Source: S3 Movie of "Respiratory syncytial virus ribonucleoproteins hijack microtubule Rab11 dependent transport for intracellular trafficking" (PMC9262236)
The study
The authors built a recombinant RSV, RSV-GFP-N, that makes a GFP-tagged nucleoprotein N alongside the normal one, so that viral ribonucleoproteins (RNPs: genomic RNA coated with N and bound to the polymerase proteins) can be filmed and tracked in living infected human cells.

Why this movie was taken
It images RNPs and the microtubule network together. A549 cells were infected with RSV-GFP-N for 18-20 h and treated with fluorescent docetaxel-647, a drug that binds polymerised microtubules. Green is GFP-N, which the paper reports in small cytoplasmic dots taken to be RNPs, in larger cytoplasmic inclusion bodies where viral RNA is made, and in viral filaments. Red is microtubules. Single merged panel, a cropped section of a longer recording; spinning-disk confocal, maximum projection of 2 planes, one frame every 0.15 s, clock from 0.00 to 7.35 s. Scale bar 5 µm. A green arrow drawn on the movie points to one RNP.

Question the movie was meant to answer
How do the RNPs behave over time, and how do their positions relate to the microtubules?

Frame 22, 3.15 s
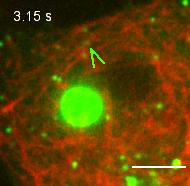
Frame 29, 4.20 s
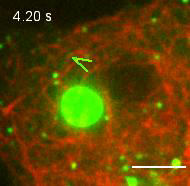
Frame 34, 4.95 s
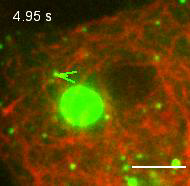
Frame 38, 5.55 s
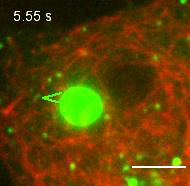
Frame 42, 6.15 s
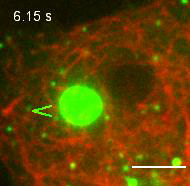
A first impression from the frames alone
The pass-by may be a particle exchange: the fast step coincides with loss of identity. The frames show the arrowed RNP reaching the pair by 4.80 s and becoming inseparable from it at 4.95 s. The dimmer member is barely visible then and not distinct at 5.25 s, while the marked particle is already beyond the pair. At 5.40 s two dots are again distinct near the pair's place. The notes read this as one RNP running through at 6-7 µm/s while the dimmer member left focus and returned. Another reading fits: the arrowed RNP stayed behind, and the dimmer member, already on the exit side, ran on. That would remove the extreme first step and shorten the single run. It would also make the meeting a stop plus a new departure, perhaps with transfer of motors or carrier. The second fast step (5.25-5.40 s) is away from the overlap, so a swap would not explain it.

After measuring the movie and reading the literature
Drawn arrow hides a dot during a pass-by
In the one encounter filmed, a viral particle seems to lose its identity as it passes two others, but the arrow drawn on the movie lies over one of them for two frames, and the brightness of the dots before and after fits a plain pass-by better than an exchange.

The first reader asked whether the arrowed RNP really runs past two others beside the inclusion body, or stops there while another dot leaves in its place. This is one event in one cell, and no arrow-free copy of the key frames exists here, so no test can show all three dots at once. The answer is a weighing of likelihoods.

The moment of confusion is real, but the annotation makes much of it. The reader's sheets lacked frame 35. There a faint dot has already cleared the pair, and the tip of the drawn arrow lies where the dimmer resident should be; in frame 36 the arrow's arm does. Light beside the arm slightly exceeds every one of 1203 control patches (55 against 52). Painting the arrow on clean background fits both frames better with a hidden dot than without. This shows a dot is there, not whose it is: its brightness could be anything from the runner's to the resident's, and frame 35 marginally prefers the lower level.

Identity rests on brightness. The runner is 42 ± 9 before and 46 ± 8 after. The resident is 81-94 before fading, 75-101 after. Pass-by needs changes of 1.10 and 1.14-fold; a swap needs 2.22 and 0.57, while the runner's own earlier range was 0.86-1.08. In arrow-free S6 such a rise occurs in 0.6% of windows, though 25 of 229 tracks show one at some time.

Three things speak for a swap. The resident had already faded to 47 at frame 34, so the departing dot could be either. A swap lowers the first fast step from 7.1 to 3.3 µm/s. Pass-by leaves a smoothed 6.0 µm/s burst, above Fig 2c and my S6 maximum. But the 7.9 µm/s step beyond the pair survives either reading, and positions beside the arrow are too poor to quote these as measurements.

S6 gave no swapped brightness in four passes, one uninformative, with a linker that used brightness; S8 was only viewed. The fading itself is unexplained; focus is a guess.

The paper uses this movie only to show RNPs on microtubules, did not quantify two-colour trajectories, and its S2 Fig already shows false links of 5.3 µm/s. Influenza foci are known to meet and separate. I found no report of an exchange and this clip supplies none. I put pass-by at 85% and a swap at 12%. What is new is small: the drawn arrow hides the dot one would need to see.

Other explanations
1. Swap: the arrowed RNP stops and the dim member leaves. About 12%. For: first step drops to 3.3 µm/s, the resident is on the exit side and already dim, and frame 35 fits a hidden dot of about 52 marginally best. The source paper shows a false link giving 5.3 µm/s. Against: the stopped dot must then more than double (2.22-fold) by frame 37; the runner would still cross at about 3.7 µm/s; and the 7.9 µm/s step 36-37 remains.

2. Transfer of motors, carrier or material. About 2%. Untestable here: neither motors nor carriers are labelled. No positive evidence.

3. Focus or motion alone hides the dim member. Probably contributes at frames 31-34 (inference). At 35-36 the arrow covers the place and a hidden dot fits better than none. It does not compete with pass-by.

4. Arrow halo or compression fakes the frame-36 light. The patch margin is narrow (55 against 52), and the synthetic arrow reproduces the exposed pixels only roughly (error about 20 grey levels). If true, pass-by would lose the sighting but not the brightness argument.

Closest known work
Nearest opened: PMC9262236 (source). Same: S2 Fig shows a false link between two RNP spots giving 5.3 µm/s in 0.15 s. Differs: two slow spots and automatic tracking, not a fast runner and a drawn arrow. What is left as new is only that the arrow in this clip hides a dot at frames 35-36.

PMC3946384 (opened by keyword): influenza PA-GFP foci; most trajectories show transient colocalization (69% MDCK, 88% A549), fusion 9% and 16%. Same: RNP-like foci meeting and parting. Differs: another virus, no identity swap.

PMC5610308 (opened by keyword): RSV RNP granules merge with glycoprotein vesicles, not with each other.

PMC13456277 (opened by keyword): later RSV-GFP-N tracking; track averages, no encounters in those passages.

PMC2881874 (not opened; abstract opening): Sendai virus nucleocapsid trafficking by vesicles.

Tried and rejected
Single Gaussian fits of the dim dot wandered beside the bright one; local peaks and joint fits replaced them. The joint fit at frame 35 gives a small gain for a third source (BIC gain 12).

Estimating the hidden dot's brightness by painting the arrow on clean background failed: 30 to 125 fit almost equally. It supports presence only, and its positions were searched freely, so an added dot could only improve the fit.

The first S6 pass search picked up tracks clustered beside an inclusion body, likely false halo tracks; repeated with those areas masked.

Microtubule bleed-through as the source of the runner dots at frames 35-36 was rejected: green there falls to about 45-77 in the neighbouring frame while red stays.

